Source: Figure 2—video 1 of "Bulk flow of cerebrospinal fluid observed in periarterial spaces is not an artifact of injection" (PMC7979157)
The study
The authors infuse tracer particles into the cisterna magna of anaesthetised mice with two coupled syringes, one injecting and one withdrawing at 2 µl/min, and compare particle motion with earlier single-syringe injections.

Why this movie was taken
It is the example recording for the dual-syringe method. Wild-type male C57BL/6 mouse, 8-12 weeks, ketamine/xylazine; two-photon imaging through a sealed cranial window over cortical branches of the middle cerebral artery. Markers: intravenous FITC-dextran (blood vessels) and 1 µm fluorescent microspheres (in CSF). The methods put dextran in the green channel and beads in the red; the movie appears to show vessels red and beads as green dots, so display colours are probably swapped. Thin coloured lines are probably particle tracks. Right: root-mean-square particle speed (v_rms, cyan), ECG (red), respiration (green); the dashed line probably marks the current time. Acquired at 30 Hz; clock 00:00.0 to 00:30.5 (min:s). Scale bar 40 µm. Blood flow direction is not labelled.

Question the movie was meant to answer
Do particles move in the perivascular spaces, where and in which direction, and does their speed vary with heartbeat or breathing?

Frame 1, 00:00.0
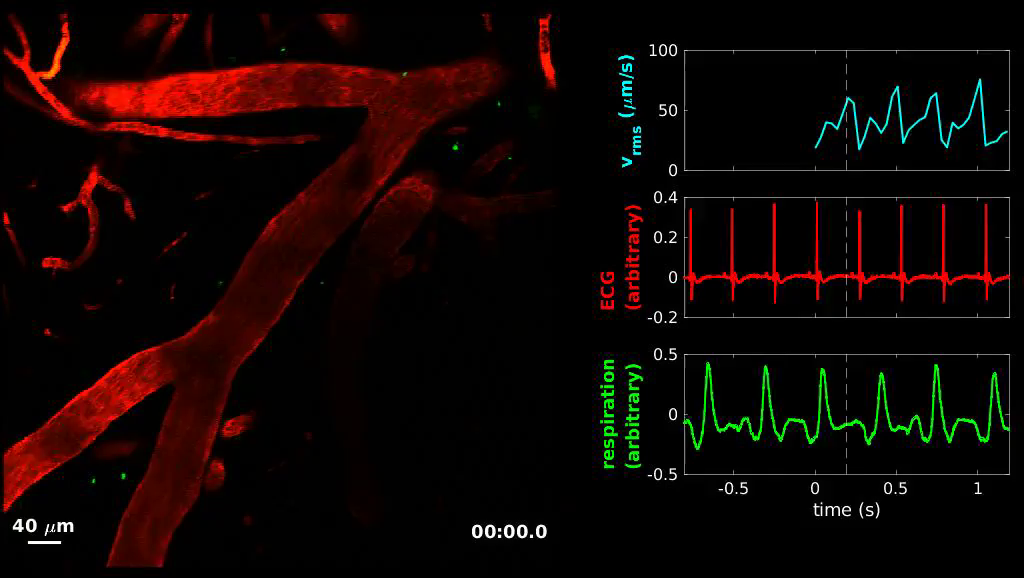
The scene is a branching middle cerebral artery segment on the cortical surface, its lumen filled with FITC-dextran, with smaller vessels around it. Around such arteries lie perivascular spaces, CSF-filled channels bounded by the vessel wall and surrounding pial and brain tissue. They carry no dye of their own, so the unlabelled margins beside the artery can be read only through the microspheres. In earlier mouse work, CSF in these spaces pulses with the heartbeat and drifts along the artery in the direction of blood flow (PMC6242982). What drives the drift is debated: arterial wall motion, or pressure added by the infusion itself. Withdrawing as much fluid as is infused should leave total volume nearly unchanged, testing that second possibility.

At the start, the microspheres have already reached the cortical surface: the brightest lie beyond and beside the upper junction, others beside the upper branch, near the lower fork and between its two daughter branches, though one frame gives no direction. The heart beats about every 0.26 s and the animal breathes about every 0.35 s, so the rhythms are separable. In the traces, v_rms swings between roughly 20 and 75 µm/s, climbing after each R wave and dropping near the next. That spacing matches heartbeat better than breathing, suggesting cardiac pulsation, but about four cycles cannot exclude a smaller respiratory effect.

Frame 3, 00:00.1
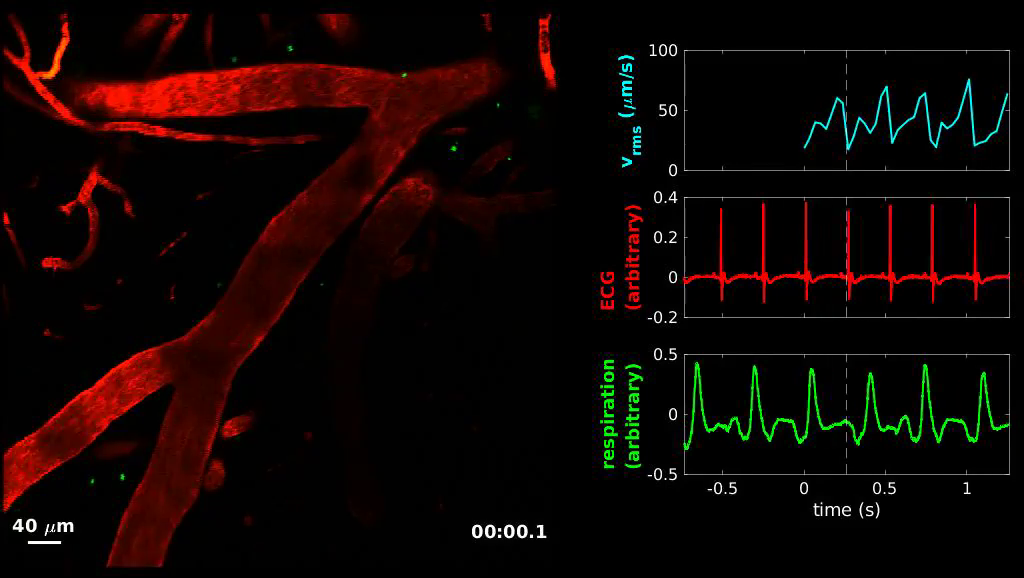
Perivascular CSF appears to be passing from the fast to the slow part of one cardiac cycle, if the dashed line marks the current moment. It advances about 0.07 s while v_rms falls from about 60 µm/s toward its minimum near 20, just as the next R wave arrives. No breath peaks in this interval, and the newly revealed trace climbs again after a later R wave, so a fifth cycle fits cardiac timing. The R wave is only the electrical trigger, and the pressure pulse reaches brain arteries later. The late-cycle peak may therefore reflect delayed wall motion, but the artery shows no measurable width change here.

Most microspheres beside the fork and daughter branches move only a micrometre or two, too little to separate flow from tissue motion. One beside the upper branch shifts roughly 9 µm toward the upper junction. The bead lodged at that junction holds still, so this is not the whole tissue moving. Because v_rms ignores direction, net drift remains unknown. The dashed line also leads the clock by nearly 0.2 s, making phase matching provisional.

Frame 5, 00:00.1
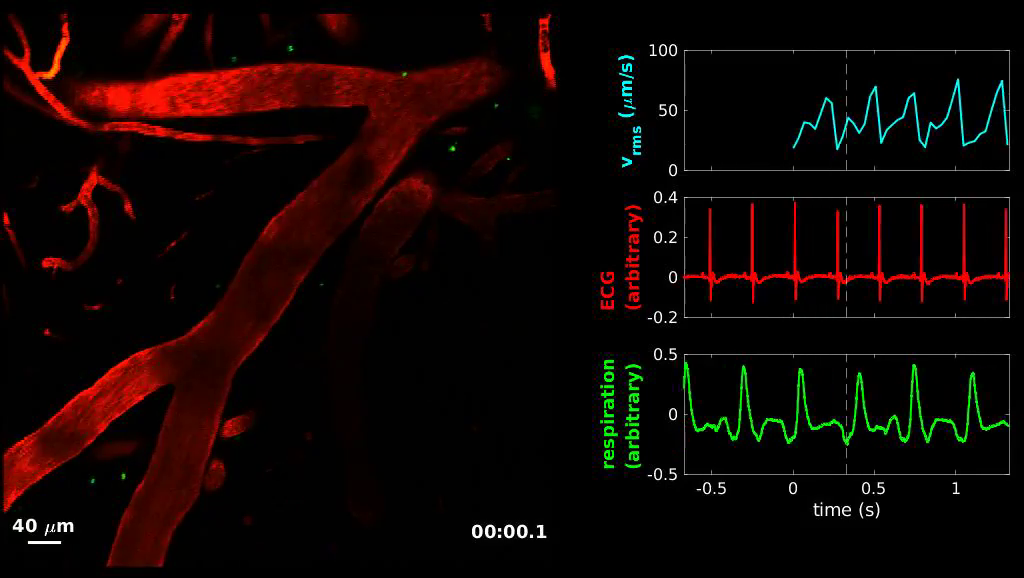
The microspheres enter the early rise of another cardiac cycle. If the dashed line marks the current moment, v_rms climbs from about 18 to 44 µm/s within roughly 0.06 s of the R wave. Breathing is at a trough, with the next breath peaking nearly 0.1 s later, so that breath's peak cannot be what starts this rise. The newly revealed trace also completes the fifth cycle, dropping from about 75 to 20 µm/s beside another R wave, which strengthens the link to heartbeat.

Several beads just beyond the upper junction, away from the long branches, shift about 1-2 µm toward it, while those beside the lower fork barely move. A couple of micrometres in this time is the order of speed plotted, so CSF is probably carrying these beads, but the step is close to measurement error and could be part of an oscillation. The artery shows no resolvable widening, so wall-driven pumping remains an inference.

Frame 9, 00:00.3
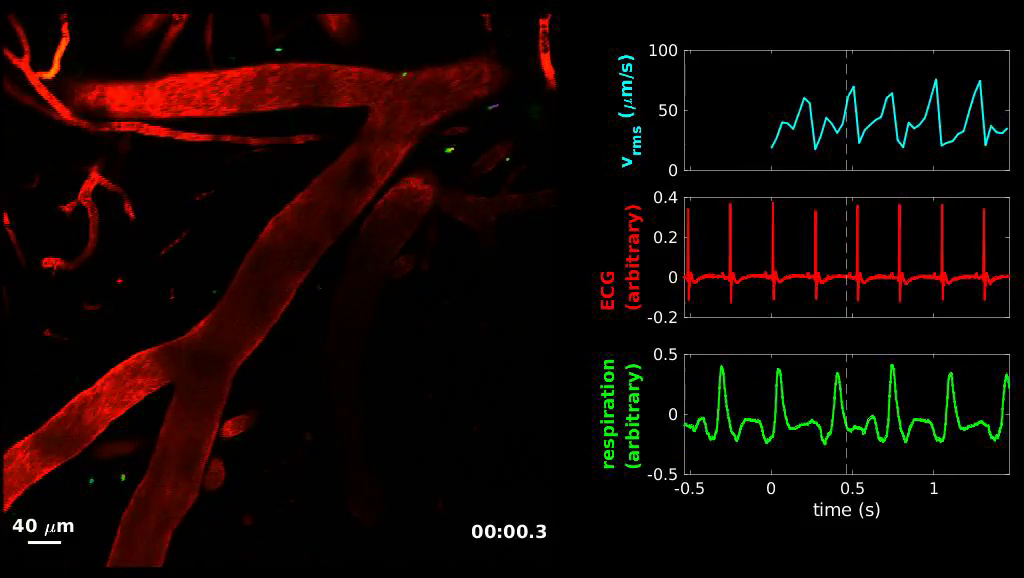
Perivascular CSF passes through the dip and second rise of one cardiac cycle. If the dashed line marks the current moment, v_rms falls from 44 to about 31 µm/s, then climbs to about 60 before the next R wave. The breath peaks almost exactly at the dip, but similar mid-cycle dips near 0.13 and 0.88 s have no breath peak, so breathing does not readily explain them.

Beside the upper branch, one microsphere shoots about 19 µm away from the junction in 0.07 s, then starts back, returning about 6 µm. CSF there therefore reverses within a beat. The plotted speed does not show this stroke, probably because so long a jump is not tracked. Beads beyond the junction move one way instead, further toward it: the brightest covers about 5 µm, or roughly 40 µm/s, with short tracks beginning there. The repeated direction suggests transport, though half a cycle cannot establish net drift. Beads at the lower fork only creep, perhaps in slower fluid, and one at the junction is still. Such differences argue against whole-tissue motion. The artery's width does not visibly change.

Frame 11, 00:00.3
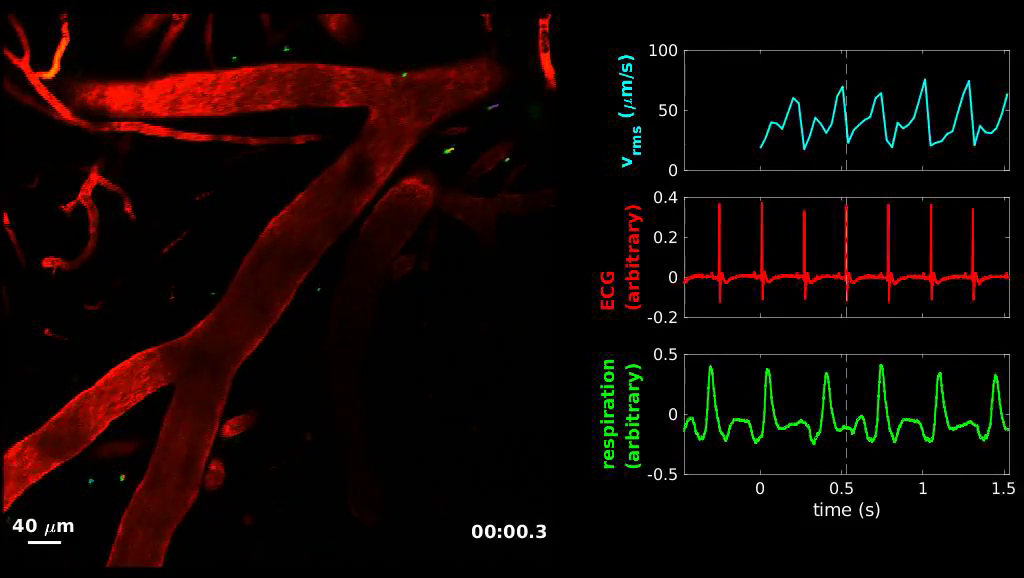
Perivascular CSF passes its late-cycle speed peak and drops sharply as the next heartbeat begins. If the dashed line marks the current moment, v_rms rises from about 60 to 70 µm/s, then falls to roughly 25 within about 0.04 s, as the line reaches an R wave. Breathing stays between peaks, so no breath peak explains this fall. Because the pressure pulse reaches the brain after the R wave, the low probably ends the previous pulse, with the new pulse starting the next rise.

Beside the upper branch, the swinging microsphere moves another 9 µm back toward the junction, roughly 130 µm/s, and nearly regains its position at 0.1 s. It has thus gone out and back within one heartbeat, the first clear sign of oscillating flow. A second bead further along that branch brightens again where it was bright at 0.1 s, probably moving through focus with the beat. Beads beyond the junction creep only about 1 µm. Those between the lower daughters add about as much, reaching 3-4 µm since the start, so they are slow rather than fixed. CSF speed therefore differs between regions. Net drift remains unproven, and the artery shows no resolvable width change.

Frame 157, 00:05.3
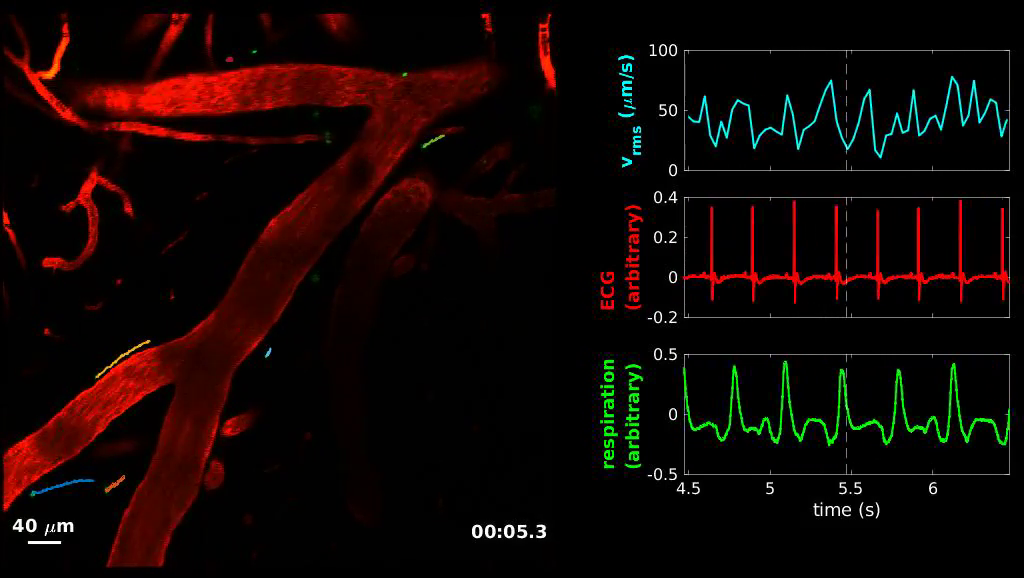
Perivascular CSF now shows net drift as well as pulsation. Between 0.3 and 2 s, two microspheres from beyond the upper junction travel about 45-50 µm toward the main segment, near 25 µm/s. Beside the lower-left daughter's outer wall, successive beads run away from the fork, the latest leaving a track of about 80 µm in 2 s. Two beads between the daughters, which seemed nearly still, average roughly 15 and 6 µm/s. The bead at the upper junction has not moved and is probably adhered.

Beside the upper branch flow reverses: a bead swings about 20 µm back and forth each heartbeat while its midpoint drifts some 30 µm away from the junction. Its return stroke comes late in the cycle, when v_rms usually peaks, so that pre-R-wave peak is probably backflow there. Breaths coincide with both highs and lows. Averaged over these beats, the upper branch is about 1.4 µm (2.6%) wider in mid-cycle than around the R wave, and the bead's outward stroke coincides with the widening. Wall pulsation is therefore present and suitably timed, but that it drives the flow is inferred. Blood direction remains unknown.

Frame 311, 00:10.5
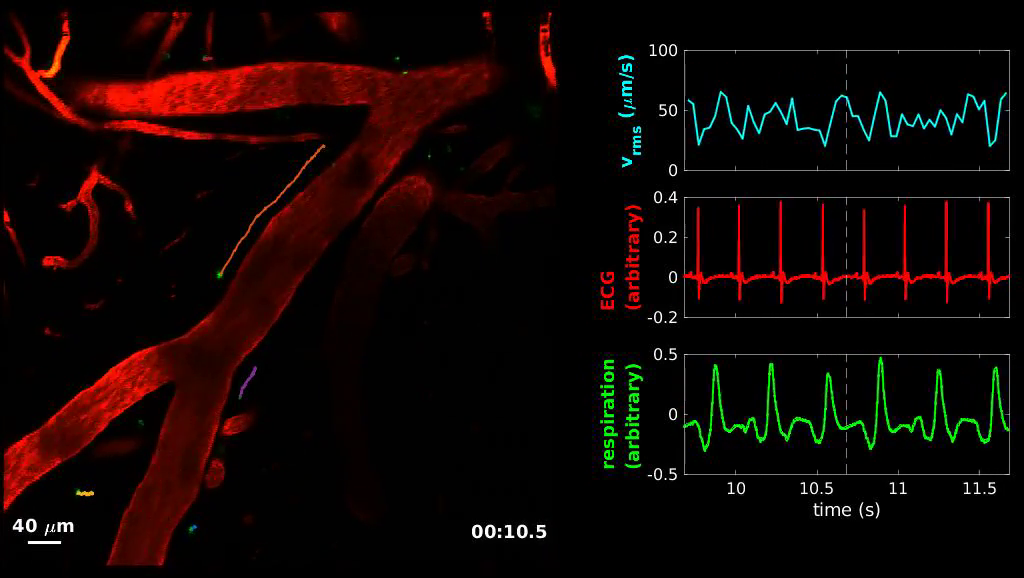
Perivascular CSF carries microspheres steadily along the main artery segment, from the upper junction toward the lower fork. One bead has drawn a track of about 200 µm in under 5 s. It moved near 25 µm/s while some distance from the wall, then near 50 µm/s once alongside it. Its forward speed pulses with the heart, from roughly 15-30 µm/s early in the beat to 55-60 in mid-beat, with almost no reversal. Past the fork, a bead on the outer side of the other daughter drifts about 40 µm away, so both daughters carry outward flow. If blood runs toward them, which is unconfirmed, CSF goes the same way. Between the daughters a bead has covered only about 20 µm. Beside the upper branch a bead still swings with each beat as it drifts away from the junction. The junction bead is still fixed, supporting adhesion.

In the latest beat v_rms falls to about 20 µm/s at the R wave, then reaches 60 about 0.1 s later. Several peaks now follow the R wave, while breaths coincide with lows and highs. The upper branch still widens by about 1.5 µm in mid-beat, so wall pulsation is measured; pumping by it remains inferred.

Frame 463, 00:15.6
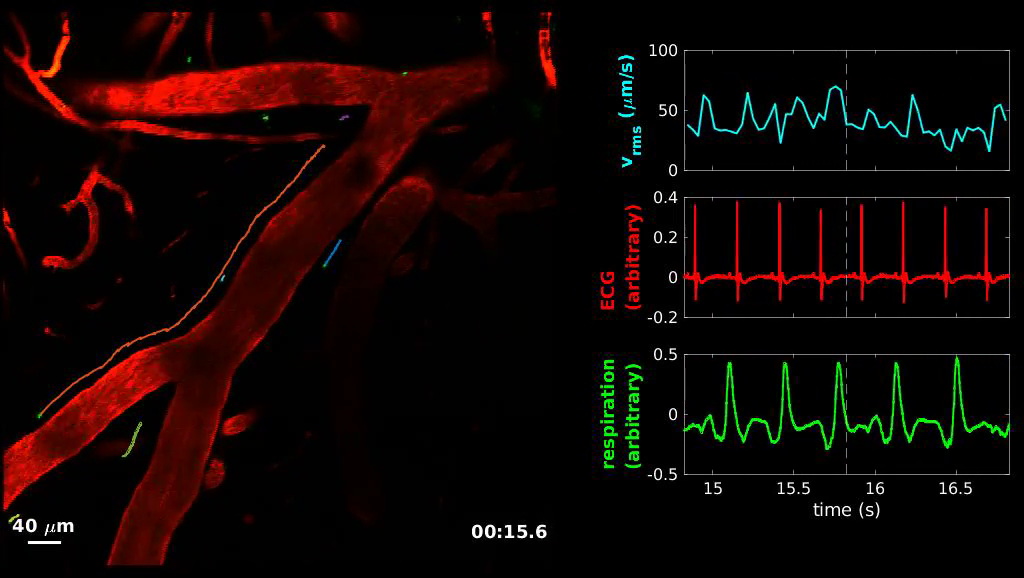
Perivascular CSF runs continuously past the fork, carrying a microsphere from the main artery segment onto the outer side of the lower-left daughter branch. Its unbroken track has lengthened by roughly 280 µm in about 5 s, averaging near 55 µm/s. It surges with each heartbeat, from about 35-45 µm/s early in the beat to about 70 in mid-beat, with hardly any backward step: here the pulse modulates a forward stream rather than reversing it. On the opposite side of the main segment, another bead sits at the fork-facing end of a track of about 35 µm, so both flanks drift the same way. The bead at the upper junction still has not moved.

Most v_rms peaks in this stretch come 0.05-0.1 s after an R wave, while breaths coincide with high, intermediate and low speeds. That favours cardiac pulsation, and suggests the early pre-R-wave peaks do not define a fixed phase. The upper branch's wall moves in step, about 1.4 µm wider in mid-beat than around the R wave, so wall motion could drive the surges. Drift with balanced infusion and withdrawal argues against added volume as its necessary cause, although syringe-driven flow is not excluded.

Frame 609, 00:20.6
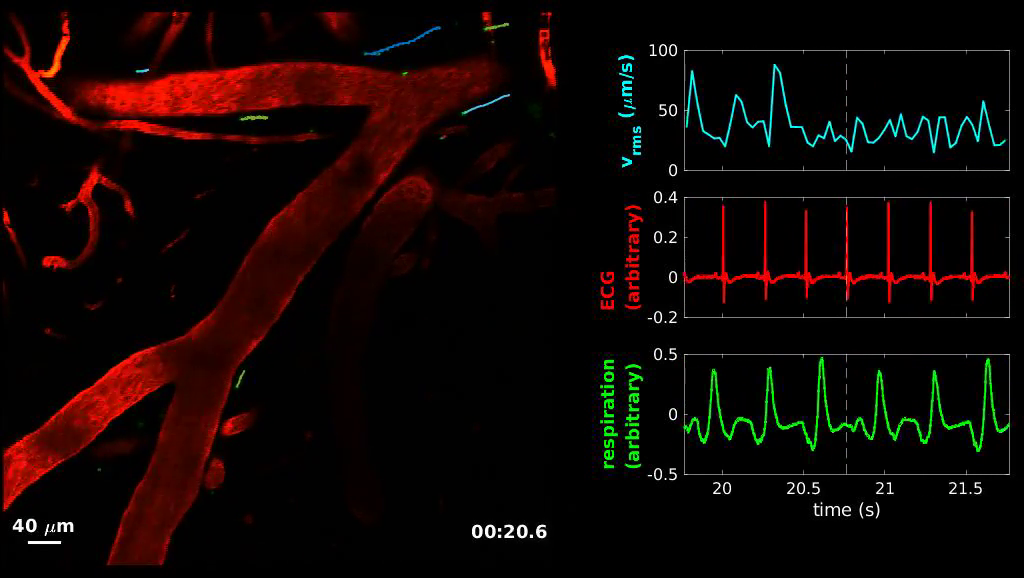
Perivascular CSF now appears to divide at the upper junction, with microspheres approaching from beyond it along both onward routes. One track of about 90 µm lengthens past the junction alongside the upper branch; another of about 60 µm lengthens toward the main segment. Farther along the upper branch an earlier bead drifts about 50 µm away from the junction, so this side branch has outward net flow even though beads in it swing back and forth with the heartbeat. Past the lower fork, a bead on the outer side of the other daughter moves away from the fork by about 20 µm in roughly 0.3 s, repeating the drift seen there before. The junction bead stays fixed.

Around 20 s, v_rms peaks of 60-90 µm/s follow R waves by about 0.07 s, supporting cardiac pacing. Later peaks mostly stay below 50 while heart and breathing rates hold steady. This probably reflects which beads are tracked, since those that drew the long fast track and others have gone, though weaker pulsation is possible. The upper branch's cardiac width change stays near 1.4 µm, giving no sign that the wall pulse has weakened.

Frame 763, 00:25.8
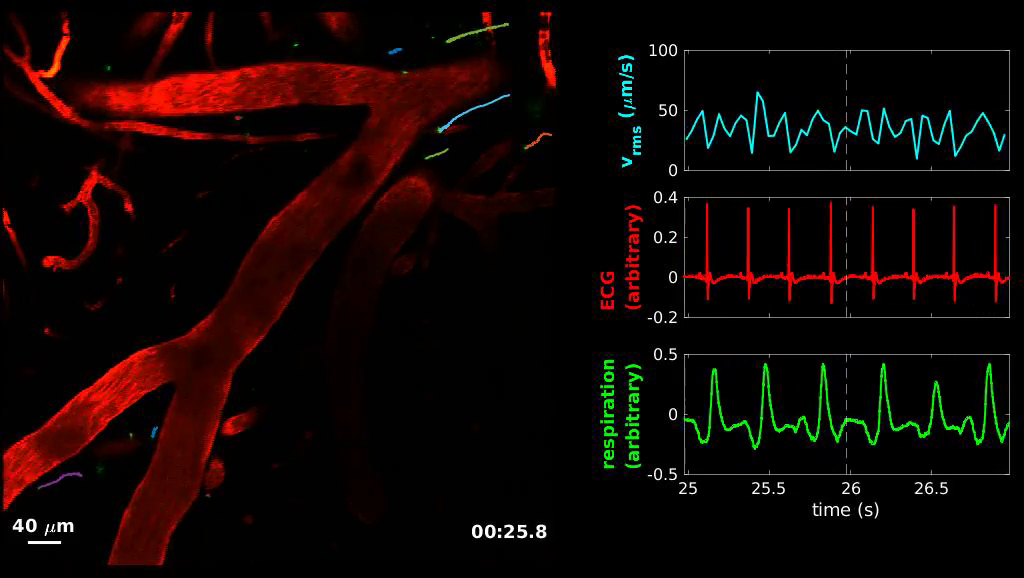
Perivascular CSF keeps feeding both routes at the upper junction, but unevenly. The bead that had passed the junction runs on beside the upper branch, covering about 60 µm in the first 1.4 s, then almost stalls there, swinging with each heartbeat around a nearly fixed place. Behind it, the track heading toward the main segment grows from about 60 to 95 µm, and another approaching the upper branch from about 30 to 80 µm. If these are the same beads, they average only 6-9 µm/s, against 40-55 µm/s for the earlier bead along the main segment. That supports the view that the lower v_rms peaks, now mostly 45-50 µm/s, reflect which beads are tracked rather than weaker pumping. The swinging bead shows how v_rms can far exceed net drift. The junction bead stays fixed.

The minimum is a better cardiac marker than the peaks: at all eight R waves, v_rms falls to 10-25 µm/s within about 0.03 s, while peaks vary in timing and number. Breaths meet no such fixed phase. The upper branch is also narrowest around the R wave, by about 1.4 µm, so CSF is slowest when the wall is at its smallest.

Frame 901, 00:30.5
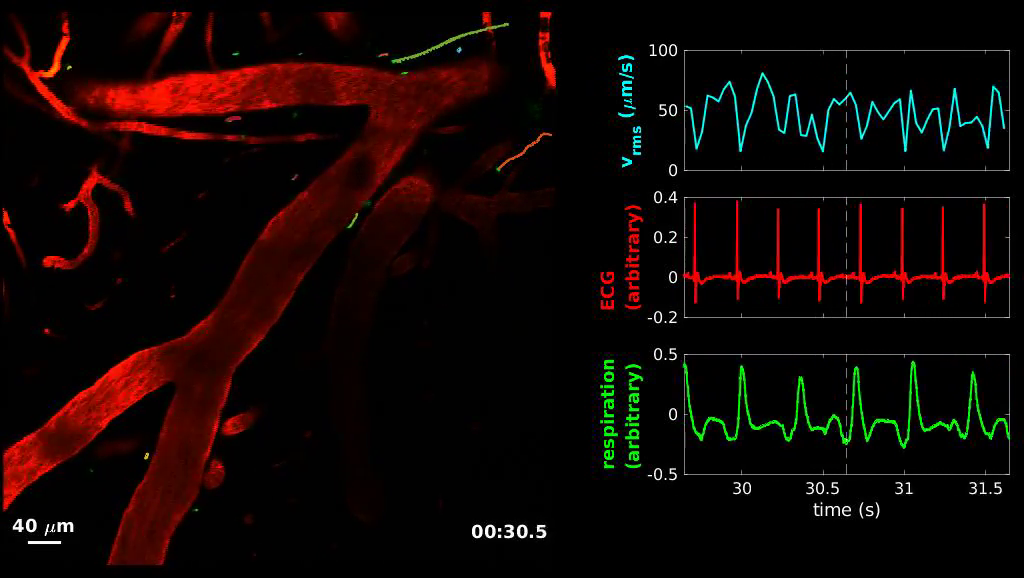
Perivascular CSF still feeds both routes beyond the upper junction. Beside the upper branch the leading bead moves on again, about 80 µm further from the junction, swinging each beat. A follower has only just drawn level with the junction: its track, if it is the same bead, doubles from about 75 to 150 µm, near 15 µm/s, faster than its earlier 9. A slower bead beyond the junction adds about 40 µm. The fastest flow is again toward the main segment, where a bead first tracked near 28 s covers about 140 µm in just over 2 s, roughly 60 µm/s, and enters the channel along the segment's flank. Its track then ends, but a faint bead remains a little further on, so the tracking stopped, not the flow. The junction bead stays fixed.

Peaks in v_rms recover mostly to 60-80 µm/s while heart and breathing rates hold steady, so the earlier low peaks probably reflected slower tracked beads. v_rms again dips near all eight R waves, though one dip reaches only about 30, while breaths meet lows and intermediate-to-high speeds. The upper branch still widens by about 1.3 µm in mid-beat. Pulsation and wall motion are thus both cardiac; what drives the net drift remains inferred.

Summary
The perivascular spaces act as CSF channels that follow the branching middle cerebral artery, and CSF in them pulses with the heartbeat while drifting away from the upstream end. At 0.0-0.3 s, most microspheres shift only micrometres, but one beside the upper branch swings out and back by nearly 20 µm within a beat of about 0.26 s. By 5.3 s, beads move from beyond the upper junction toward the main segment, and away from the lower fork. At 5.8-15.6 s, one bead runs along the main segment and past the fork at about 50-55 µm/s once beside the wall, surging in mid-beat with almost no backtracking. At 15.6-30.5 s, CSF from beyond the upper junction feeds both the upper branch and the main segment, some beads at 6-15 µm/s and one near 60. The artery wall pulses too: averaged by cardiac phase, the upper branch is about 1.4 µm (2.5%) wider in mid-beat than around the R wave, and the two daughters change by under 0.5 µm. Wall motion is the likely source of the pulsation, as proposed earlier (PMC6242982), but this movie does not test what drives the net drift.

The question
The movie answers this largely. Beads move in the spaces flanking the artery, from the upper junction toward the lower fork on both sides of the main segment, outward along both daughters, and along the upper branch away from the junction (5.3-30.5 s). If blood flows toward the daughters, this drift runs with it, but blood direction is unconfirmed. Speed varies with heartbeat: averaged over all beats, v_rms runs from about 29 µm/s just after the R wave to 46-48 later, and about four in five minima fall within 0.05 s after an R wave. Averaged over 94 breaths it is flat at 40-42 µm/s, so no respiratory effect is resolved. Bead speeds measured from the images match v_rms best at the dashed line, not at the clock reading, although a shift of one whole beat fits as well. Drift occurs with balanced infusion, but comparison with single-syringe injection needs other recordings.

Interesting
1. The slowest moment is more regular than the fastest: v_rms minima cluster just after R waves, when the artery is also narrowest, before the pressure pulse widens it. Peaks vary, and the early pre-R-wave peaks probably come from backflow beside the upper branch. I am fairly sure of the minima, less of the peaks. Fast line-scan diameters with signed velocities would test it.

2. One heartbeat gives different flow in neighbouring channels. Beside the main segment beads surge forward with hardly any reversal; beside the upper branch one swings about 20 µm each beat and nets only 10-20 µm/s. Drift also differs several-fold between beads passing the upper junction. The differences are secure, the cause uncertain: depth, channel width or downstream resistance may differ. In one model, wall pulsation alone gives oscillation with little net flow, and a small steady pressure gradient adds the drift (PMC7771676). Dye-filled spaces with three-dimensional tracking would help.

3. One bead stays at the upper junction for all 30 s, within about a micrometre, while others pass nearby. It probably adheres there, though a slow zone where flow divides is possible. It also argues against gross tissue drift. Longer recordings, repeat injections and less adhesive beads would show whether junctions trap particles.

